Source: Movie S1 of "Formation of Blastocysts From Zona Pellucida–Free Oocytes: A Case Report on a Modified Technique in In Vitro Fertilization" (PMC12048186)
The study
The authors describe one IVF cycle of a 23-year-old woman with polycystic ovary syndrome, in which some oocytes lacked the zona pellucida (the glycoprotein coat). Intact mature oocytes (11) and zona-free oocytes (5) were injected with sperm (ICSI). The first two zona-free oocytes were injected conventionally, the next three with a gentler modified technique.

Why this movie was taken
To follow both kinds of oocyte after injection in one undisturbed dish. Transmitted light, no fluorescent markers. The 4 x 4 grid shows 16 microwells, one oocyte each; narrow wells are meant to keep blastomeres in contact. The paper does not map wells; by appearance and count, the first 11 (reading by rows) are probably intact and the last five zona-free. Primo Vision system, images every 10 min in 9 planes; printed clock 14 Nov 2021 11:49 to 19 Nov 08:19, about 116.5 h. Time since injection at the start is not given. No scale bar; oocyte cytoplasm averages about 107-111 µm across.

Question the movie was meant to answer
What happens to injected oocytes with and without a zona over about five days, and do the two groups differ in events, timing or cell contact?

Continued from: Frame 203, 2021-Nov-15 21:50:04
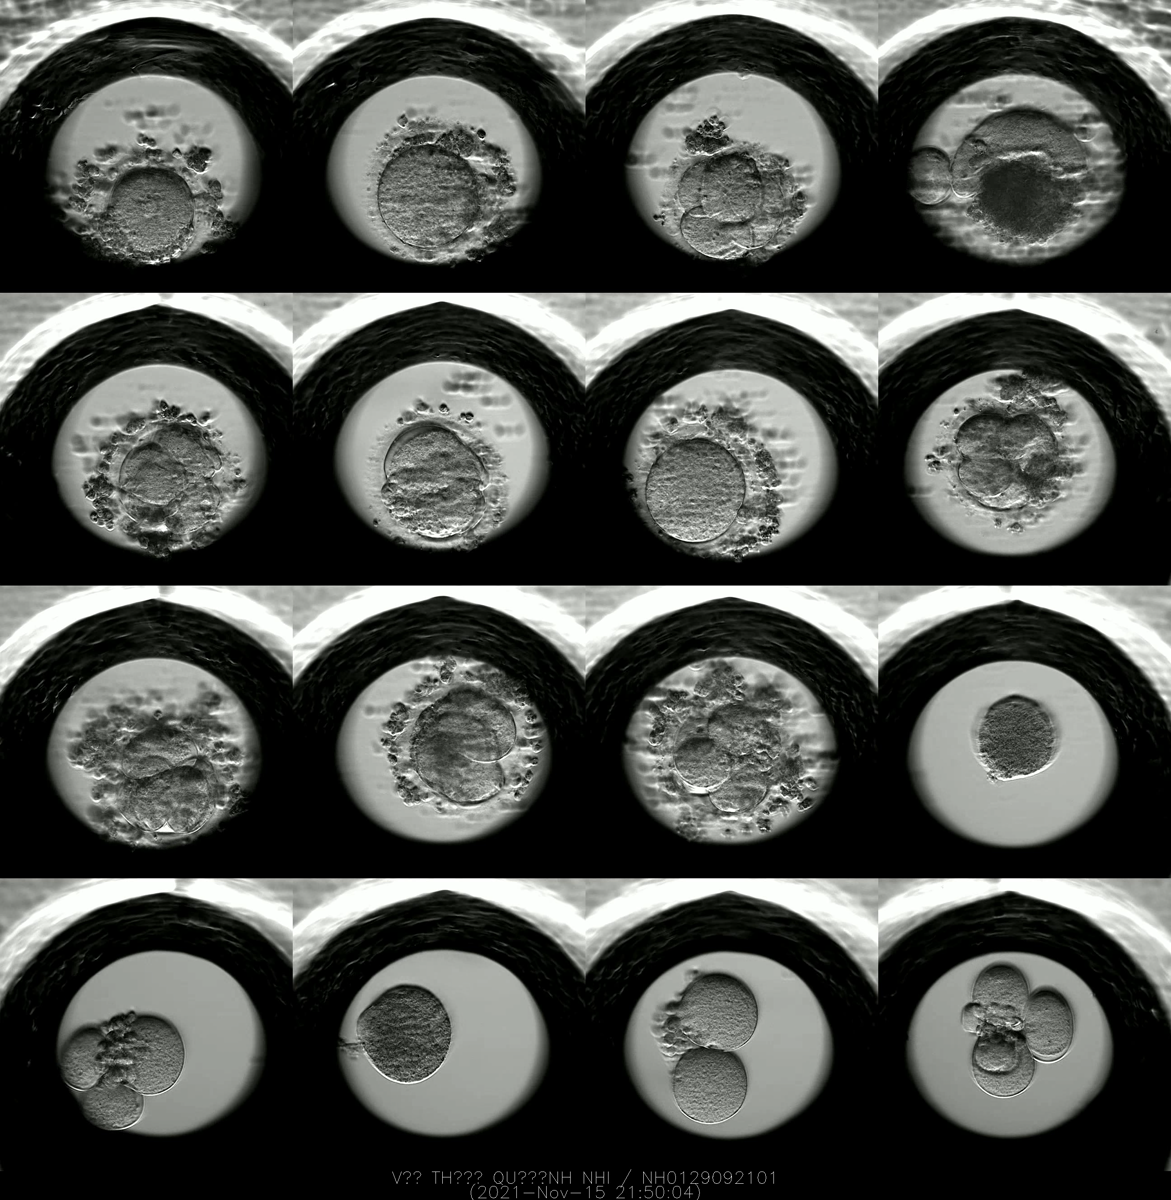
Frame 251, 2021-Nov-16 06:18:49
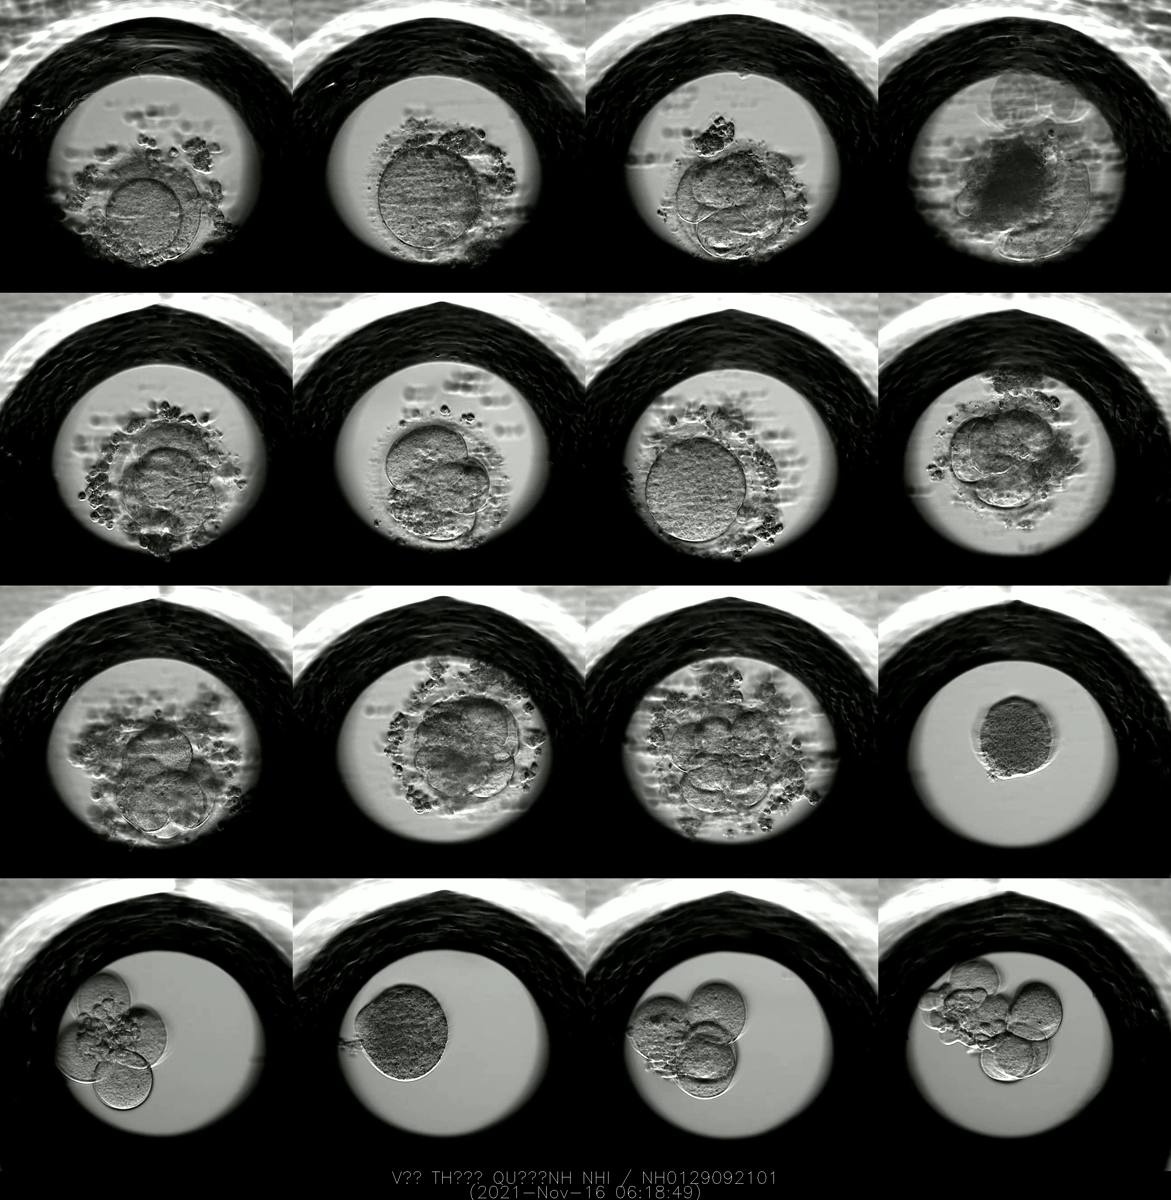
The two better bare embryos are now at the four-cell stage, with daughters still running out of step. The fourth's cells divide one after the other, the first by about 22:28 and the second by 23:08, soon after their nuclei vanished. The second's lagging cell divides by about 23:28, some two and a half hours after its sister. Both then stay near four cells, probably in interphase, clustered against the well wall with one cell overlying another. This shows contact, but rounded borders argue against compaction. In the fifth, two of the three large cells divide, one by about 05:40 and another by 06:00, and the cluster loosens; the third large cell stays whole.

The eleventh intact embryo begins third cleavage around 04:28 and has about seven or eight smaller cells by 06:18, now ahead of the bare group. The sixth and tenth gain cells inside their zonae. The first intact zygote loses its round outline again between about 00:00 and 00:50, then shows a smooth cell overlapping another: probably a first cleavage that holds, after the failed attempt. The fourth's complex turns, with rounded bodies of uncertain identity. The second and seventh remain undivided.

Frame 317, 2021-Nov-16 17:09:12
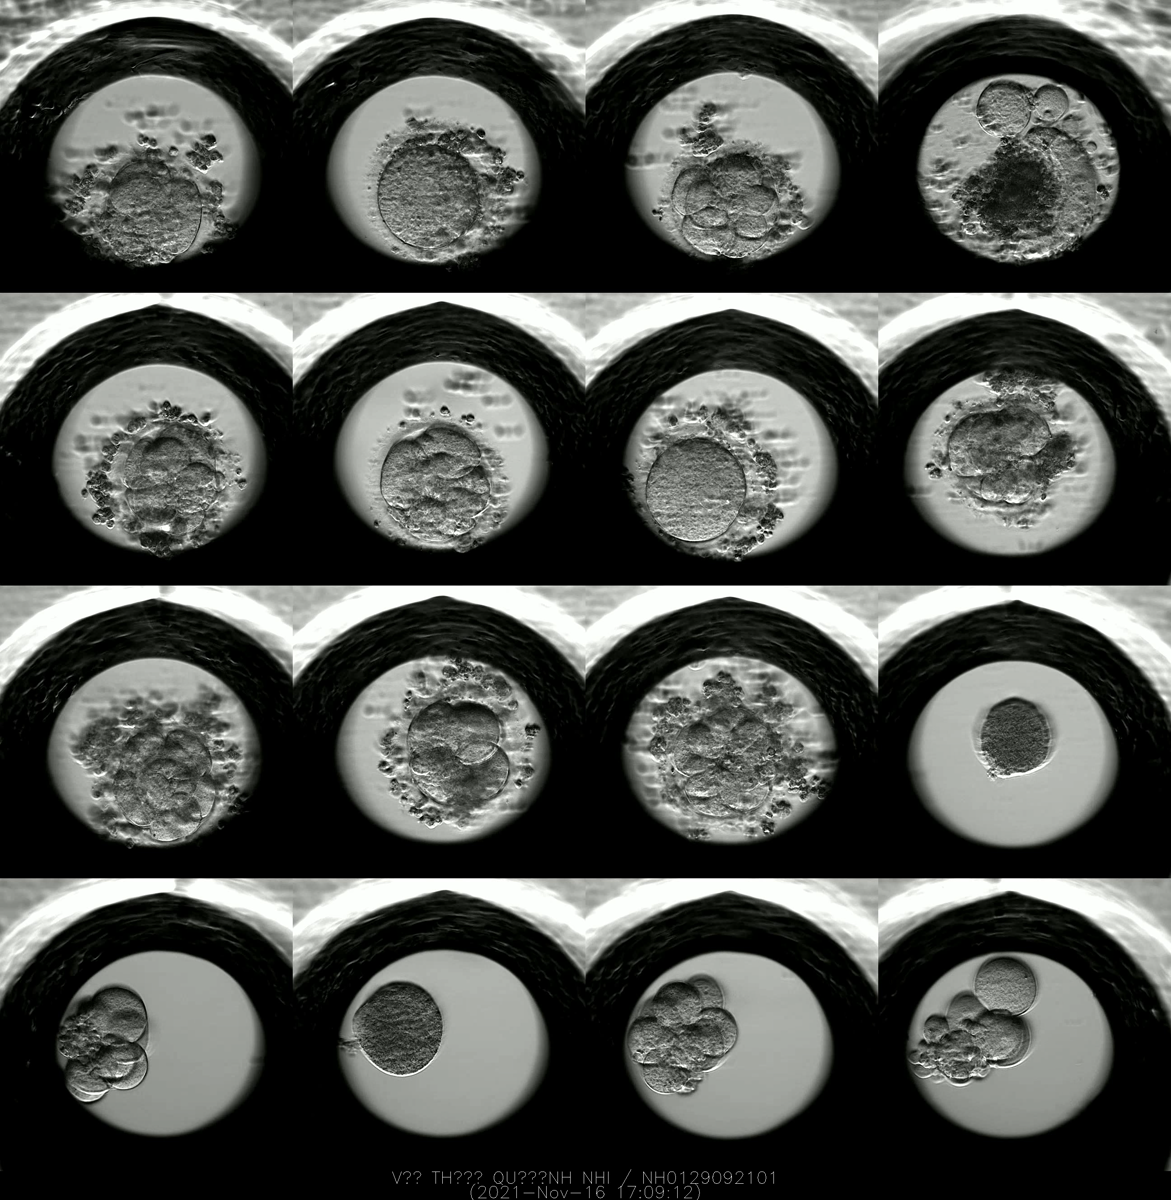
Third cleavage now reaches the better bare embryos, roughly 6 to 8 hours after the eleventh intact embryo began it. The fourth zona-free embryo stays at four cells until about 10:50, then divides to about seven or eight smaller cells by 12:50. The second does the same over those hours. Both stay clustered without a zona, probably through growing adhesion plus support from the well wall, but their cells are still rounded, so I cannot call compaction. From other work, the embryonic genome takes over at about this stage.

The fifth diverges: its remaining large blastomere tries to divide and fails. It deforms from about 12:10, appears as two or three overlapping lobes between 12:50 and 14:10, then smooths back into a single sphere by about 15:30. Its diameter, about 0.6 of an oocyte's, is almost the same before and after, so the furrow probably regressed or the daughters fused. Such reverse cleavage is common in human embryos, seen in about a quarter of biopsied blastocysts in one series (PMC9356443), and could leave this cell with extra chromosomes. It ends on a narrow contact with a clump of small cells and fragments.

The third, fifth, sixth and ninth intact embryos also gain cells, overlapping the bare group's timing, and the first goes from a smooth cell to several. The tenth now shows a few large lobes, from rotation or possibly blastomere fusion. The fourth's rounded bodies sharpen only through refocusing. The second and seventh remain undivided, supporting arrest.

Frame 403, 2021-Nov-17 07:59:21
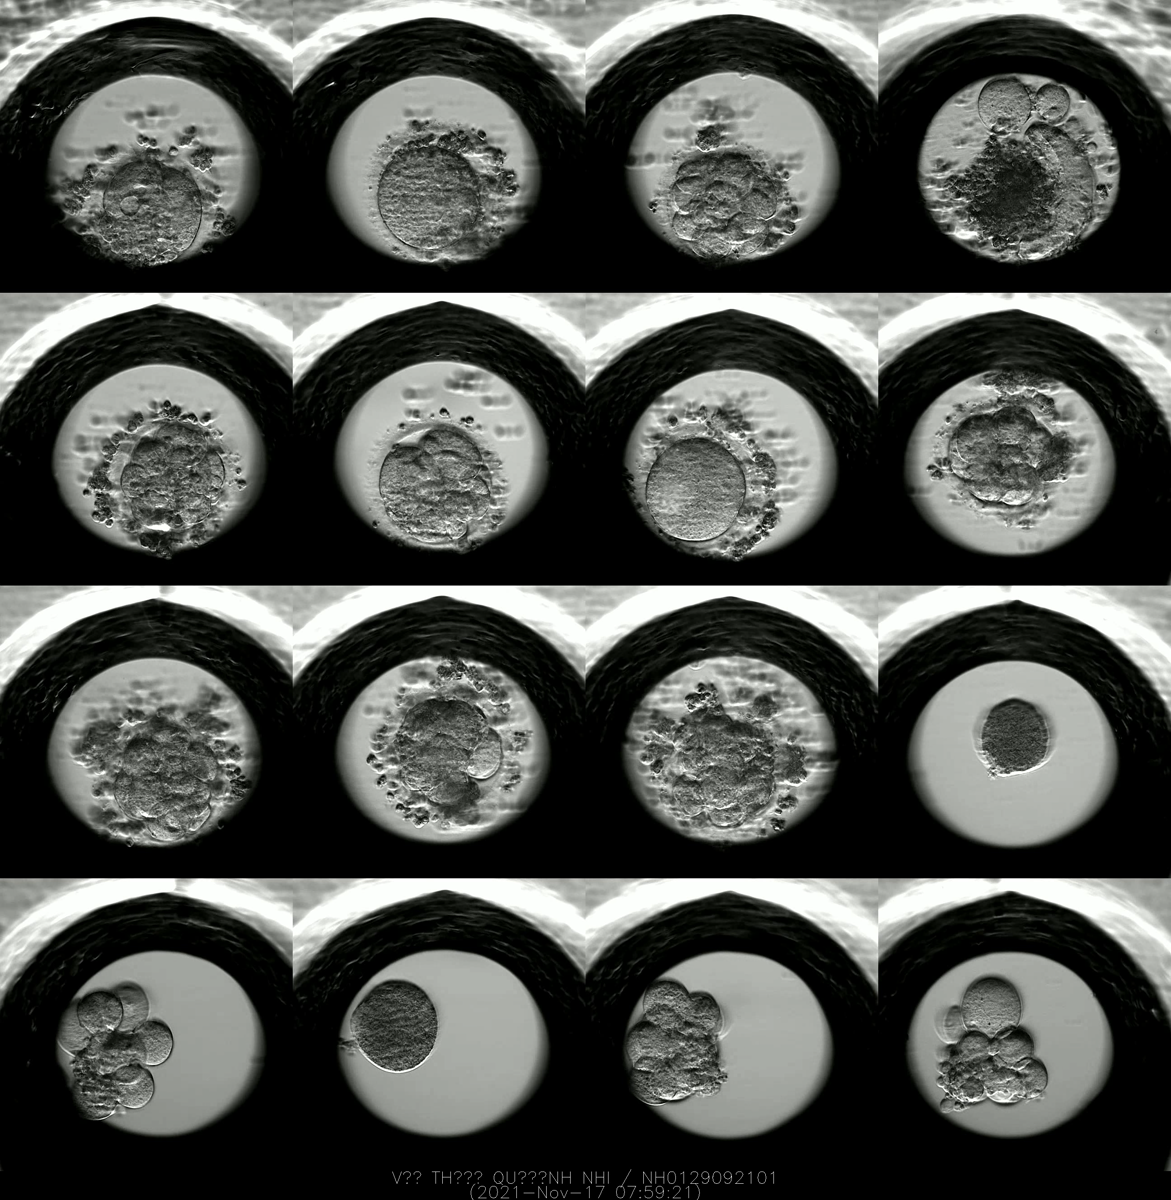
The dividing embryos are still cleaving, adding smaller cells without overall growth, and a few may be starting to adhere more tightly. The ninth and third intact embryos gain many smaller blastomeres. The eleventh's cell borders, still distinct around 05:39, are blurred by 07:59, and the fifth's mass draws in slightly from its zona. Both changes fit early E-cadherin-driven compaction, but focus and overlying cumulus cells could mimic it.

The bare embryos lag in that respect. The second spreads into a looser cluster of round cells around fragments. The fourth's cells reshuffle around 05:39 into a taller stack, with some inner borders becoming indistinct, perhaps early flattening. The fifth's large cell still does not divide, while its small-cell clump shows more distinct round cells and gathers beneath it, so only part of that embryo has stalled.

The tenth now looks multicellular beside one clear cell, weakening my fusion suggestion. The first shows a ring, a nucleus or vacuole, in a large cell. The second and seventh intact oocytes remain undivided.

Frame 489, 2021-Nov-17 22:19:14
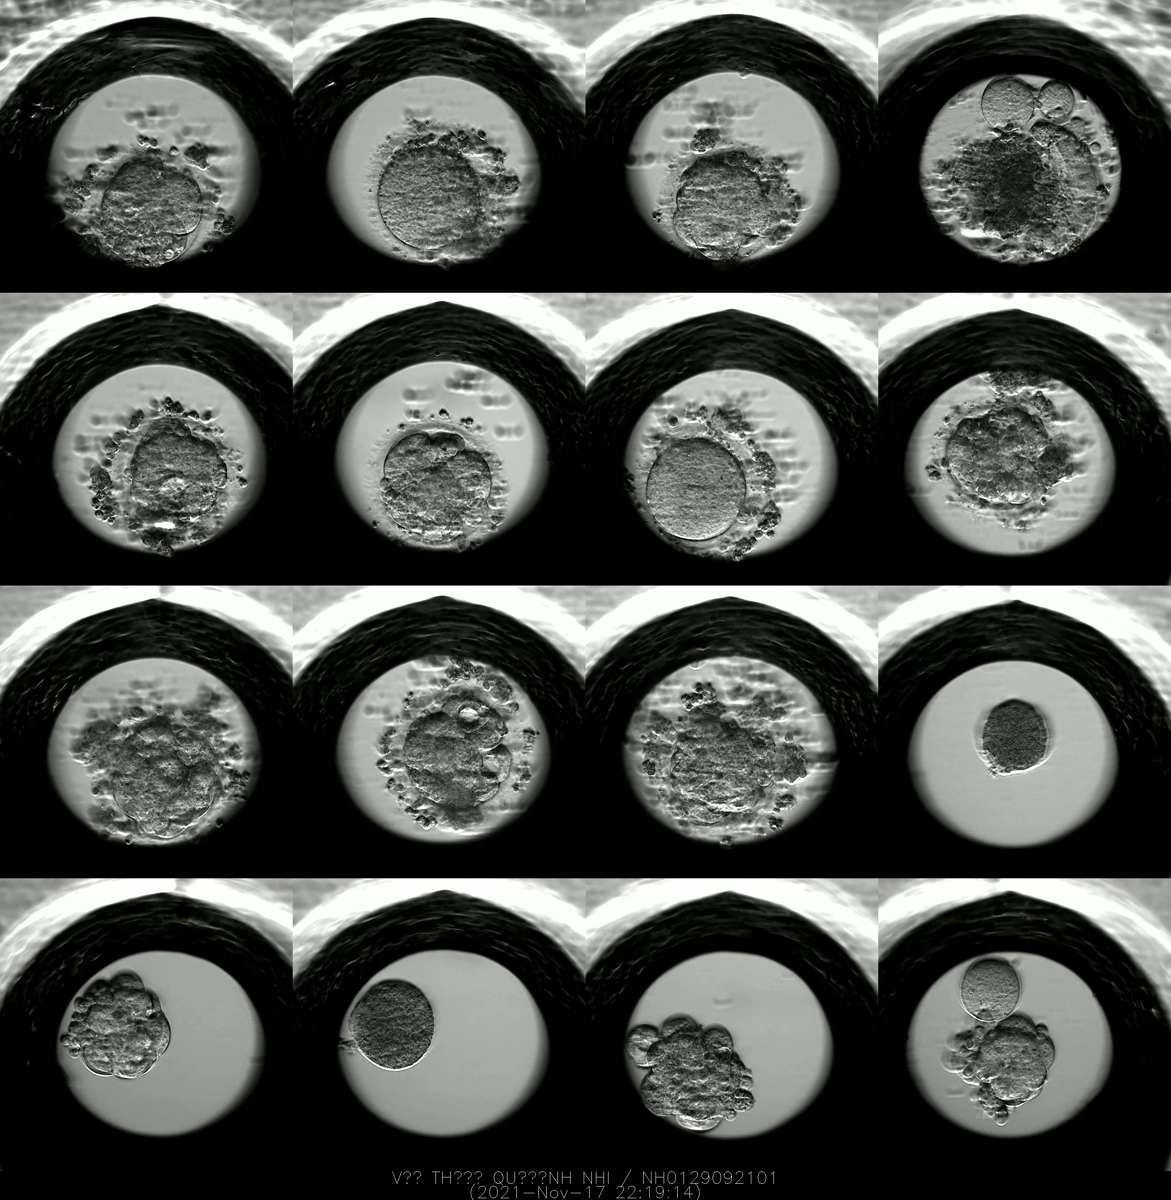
All three bare embryos are now compacting, so neither bringing cells together nor tightening them requires a zona. A further round of cleavage comes first: the second and fourth gain more and smaller cells between about 09:20 and 14:40. The fifth's small-cell clump and the fourth embryo draw in first, around 13:00-15:00, losing many inner borders. The second stays a loose cluster until about 18:20, then gathers within an hour or so into a rounded, scalloped mass by 19:40, with blurring borders by 22:19. That reverses the spreading I noted earlier. Its position against the well wall may have helped, but the blurred borders now suggest true adhesion, probably E-cadherin contacts tightened by actomyosin tension at the outer surfaces. The fifth's large cell remains round and excluded; in other human embryos, weakly contractile cells are left out of compaction.

Intact embryos overlap in timing: the eleventh condenses by about 15:00 and the third by 17:40, before its outline becomes less even. The fifth also tightens, and the sixth's cell borders fade. The tenth gains a clear, ringed space, a vacuole or early cavity; no blastocoel is certain. The second and seventh oocytes remain undivided.

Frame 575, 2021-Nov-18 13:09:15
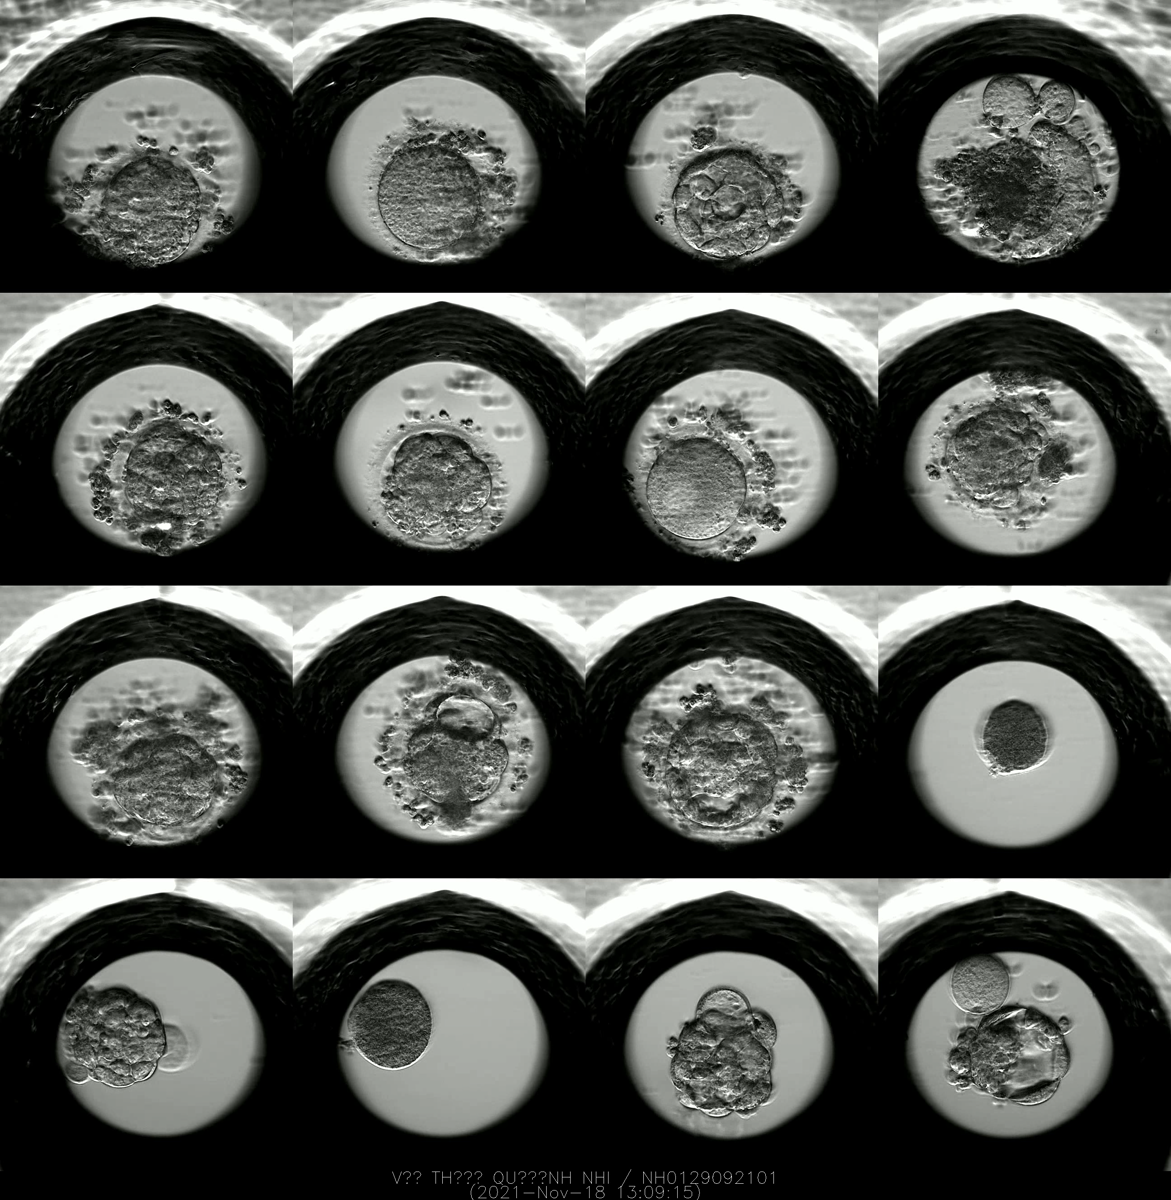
Cavitation has begun in both groups. The clearest case is the fifth zona-free embryo: separate clear spaces appear in its compacted clump by about 10:10, merge into one cavity by 11:10-11:50, and by 13:09 form a large cavity with a thin cellular rim. Outer cells are probably becoming trophectoderm, sealing with tight junctions while Na⁺/K⁺-ATPase draws in salt and water follows. A zona is therefore not needed for this. The undivided large cell stays outside, so it did not stop the rest from cavitating.

The fourth leaves the well wall, stretching between about 03:00 and 04:20 with a clear dome at one end, then rounds up by 08:00, leaving one rounded body outside. By 13:09 it again bears clear domes, either early cavities or swollen, vacuolated cells. The second stays a compact cluster without a definite cavity; the pale vesicle beside it from about 11:50 is uncertain.

Among intact embryos, clear spaces open in the third and eleventh by about 10:40, so timing overlaps. The tenth's ringed space enlarges greatly but stays at one side, either a cavity or a vacuole. The second and seventh remain undivided.

